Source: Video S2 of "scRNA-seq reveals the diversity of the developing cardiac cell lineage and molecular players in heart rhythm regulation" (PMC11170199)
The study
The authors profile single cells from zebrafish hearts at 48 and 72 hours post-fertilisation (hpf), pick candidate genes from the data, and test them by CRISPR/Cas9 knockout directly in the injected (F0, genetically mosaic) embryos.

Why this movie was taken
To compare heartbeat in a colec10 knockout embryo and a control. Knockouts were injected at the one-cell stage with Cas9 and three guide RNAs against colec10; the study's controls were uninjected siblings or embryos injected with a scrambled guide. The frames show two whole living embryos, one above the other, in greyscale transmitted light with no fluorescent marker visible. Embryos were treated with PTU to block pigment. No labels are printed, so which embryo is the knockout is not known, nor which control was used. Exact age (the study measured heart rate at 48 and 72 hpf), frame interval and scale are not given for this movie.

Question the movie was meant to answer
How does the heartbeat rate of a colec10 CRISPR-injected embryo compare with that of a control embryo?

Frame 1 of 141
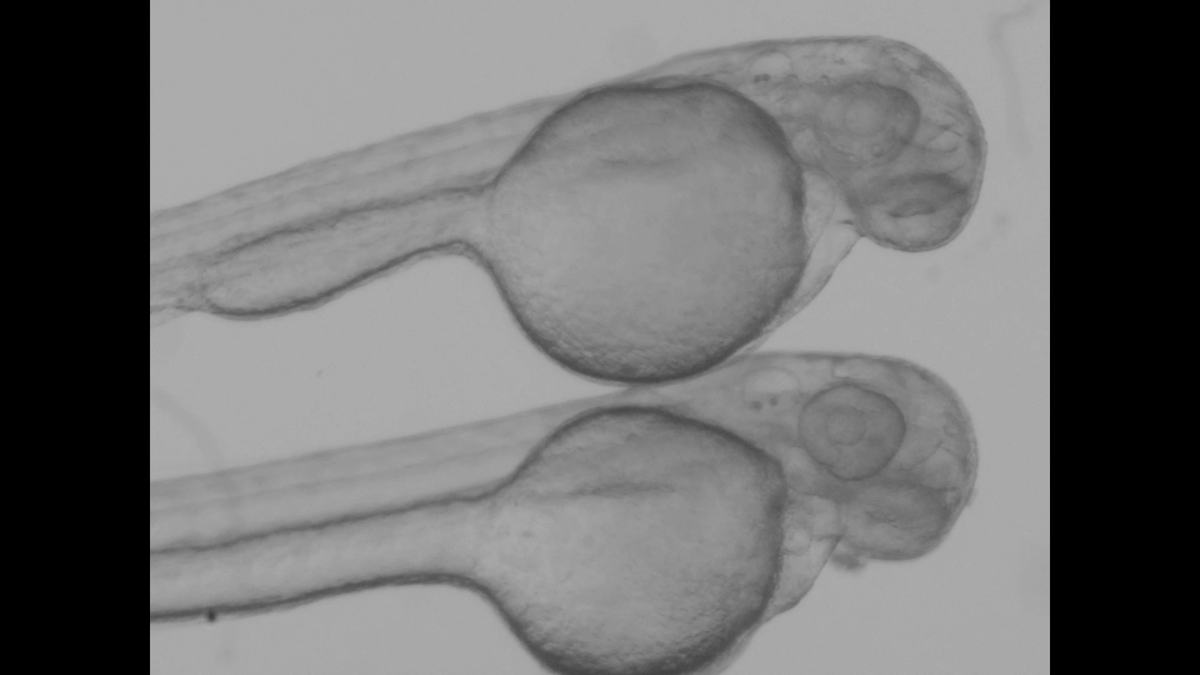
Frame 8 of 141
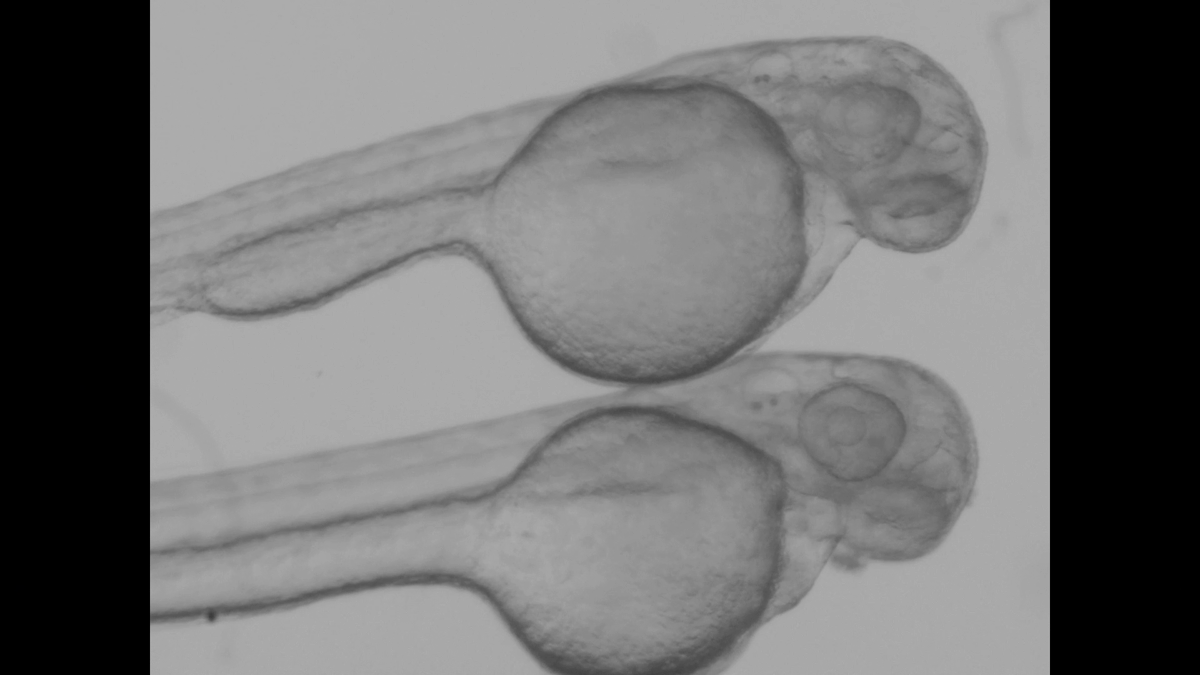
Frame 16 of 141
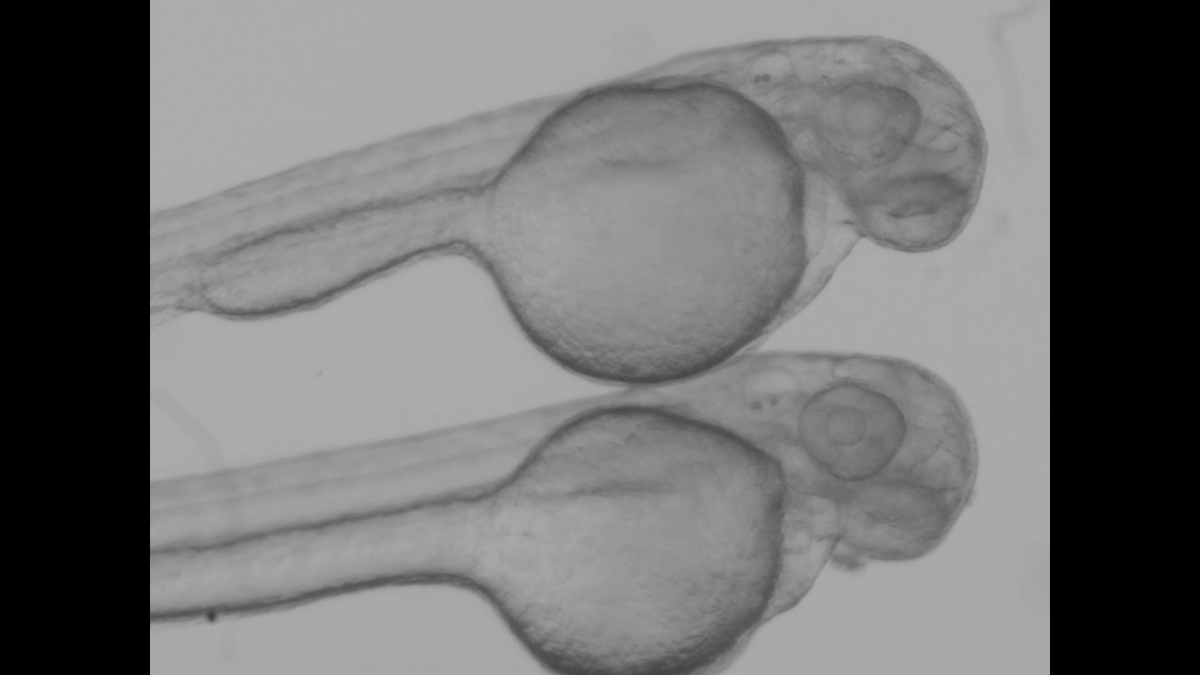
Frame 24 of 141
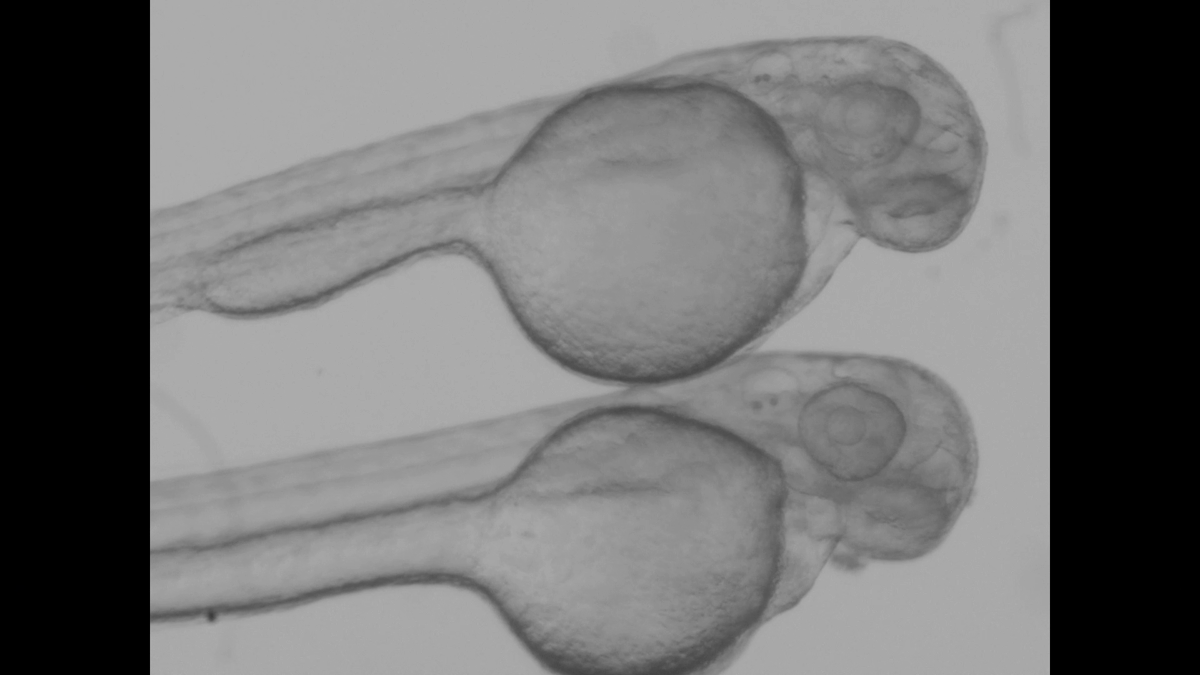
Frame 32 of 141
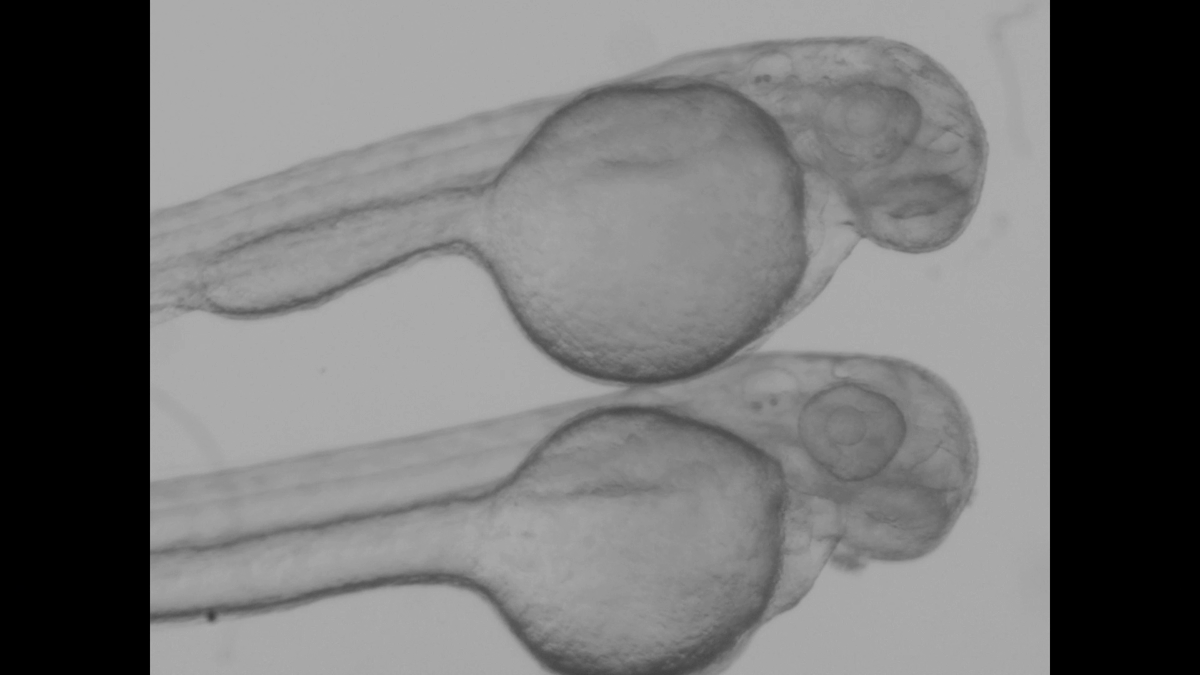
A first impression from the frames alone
One heart beats at about 58% of the other's rate, and both rhythms are regular. Seen: the lower heart starts nine ventricular fillings about 15.3 frames apart, and the upper heart starts five beats about 26.4 frames apart. Intervals within each heart vary by about a frame, so the gap far exceeds the counting error and does not depend on frame interval. Inference: if the upper embryo is the colec10 knockout, losing a secreted lectin slows a heart whose body looks grossly normal. That would be unexpected for a gene not usually thought of as a pacemaker gene. Neither embryo is labelled, and one pair cannot exclude differences between clutch-mates, in stage, or from injection.

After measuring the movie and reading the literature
Slow-heart embryo beats at 58% of neighbour's rate
In this two-fish movie one embryo's heart beats steadily at 58% of the other's rate, which is the slow-heart result the paper itself reports for colec10 knockouts, shown here in one unlabelled and unusually extreme pair.

What could not be tested comes first: the fish are unlabelled and ungenotyped, there is one colec10 pair, and no movie of two controls exists. The cause of the slow beat is therefore untested.

What is seen is firm. Two embryos share a field. The lower heart repeats every 15.34 frames over nine beats, the upper every 26.3 over five. Interval scatter is 0.2 frame on the cleanest signal and up to 1.5 on the worst, far below the 11-frame gap. The rate ratio is 0.58 whatever the frame interval. No frames are repeated, background shows neither rhythm, and the ratio does not suggest 2:1 block. The first reader's observation is confirmed.

The interpretation is the paper's own result. It reports 110 bpm in colec10 knockouts against 146 in scrambled siblings at 48 hpf (n=109), plots this in Figure 4E and, at 72 hpf, in Figure S6, and cites this movie as illustration. The guides cut efficiently in tested embryos (Figure S5), though not shown for those filmed. The upper fish is very probably the knockout (inferred).

Two qualifications remain. First, this one pair is extreme. The paper's median ratios are about 0.75 and 0.89; 0.58 needs nearly the slowest knockout beside nearly the fastest control at 48 hpf (rough probability 0.006). The atp1b3b video, one of one other opened, is likewise more extreme (0.60 against 0.81). It is another gene, so it neither repeats nor controls the colec10 effect.

Second, 'grossly normal' needs care. Flicker of moving blood is strong over the yolk and trunk of the lower fish and near noise in the upper. But evidence cuts both ways: the upper yolk is about half as sharp, a faint trace follows a vein-like path, and a spike-in shows that flow at a quarter of the neighbour's contrast would be barely found. So flow is weak or poorly visible in one fish, not proven absent. Both fish in the atp1b3b movie show flow, so a slow beat need not hide it. Phase maps hint at tube-like motion but are disorderly in places, and I claim no looping defect here.

Delay or malformation could contribute. Heart rate rises with stage, yet 24 against 48 hpf gives only 0.77. Slowing of this size is known in dlst mutants (81 against 143 bpm). Rates in looped against unlooped knockouts, a cutting control guide, and the stable mutant would decide.

Verdict: real, already in the source paper, low residual interest.

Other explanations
1) Developmental delay or younger fish (about 0.2 as main cause in this pair). For: weak flow; eye-to-otic gap looks larger by eye in the upper fish (pose differs). Heart rate rises with stage: 106 bpm at 24 hpf, 137 at 48, 171 at 72 (PMC13262856). Against: eye, lens and otoliths similar; 24/48 hpf is only 0.77, so delay alone does not reach 0.58; median injection effect without cutting is nil.
2) Secondary to heart malformation, poor health or off-target/triple-cut damage (about 0.2). For: weak flow; ratio beyond the typical effect; the scrambled guide does not cut, so cutting damage is uncontrolled. Against: no gross edema seen; rhythm regular; malformed/edematous embryos were separated before counting.
3) Ordinary clutch variation (about 0.03): nearly all uninjected points lie at 120-160 bpm, lowest about 112.
4) Local temperature or anaesthesia (about 0.02): same field.
5) Imaging artefact or aliasing of the rate gap (<0.01): checks. The remaining few percent is unresolved.
For weak flow separately: lower sharpness of the upper yolk or blood on the far side (about 0.45), supported by the halved texture and faint vein-shaped trace.

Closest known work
Nearest: PMC11170199 (source, opened): same gene, result and movie. Left as new: only that this one pair is more extreme than the medians and that flow is weakly visible in the slow fish. PMC4335124 (opened): dlst mutants, 81 against 143 bpm at 72 hpf (ratio 0.57), regular-sized slowing in a stable mutant; different gene. PMC13262856 (opened): heart rate against stage. PMC5373641 (opened in part): COLEC10 mutated in 3MC syndrome, CL-L1 as chemoattractant; craniofacial. PMC8606204 (abstract only): 3MC type 3 with cardiac anomalies listed. PMC5815850, PMC3597335 (abstracts only): other zebrafish heart-rate genes.

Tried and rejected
Duplicate or spliced frames: none. Hidden faster beat or 2:1 block in the upper heart: not seen. bpm from 34 fps: unsafe. Flow absence: narrowed to 'weak or poorly visible' after the sharpness, spike-in and residual tests. Looping defect or travelling wave from phase maps: dropped as a claim. Heart residual after periodic fit larger in the lower fish (0.98 against 0.53): confounded by motion size. mmc19 as a negative control: wrong, it is another knockout. Another colec10 zebrafish heart paper: none returned.

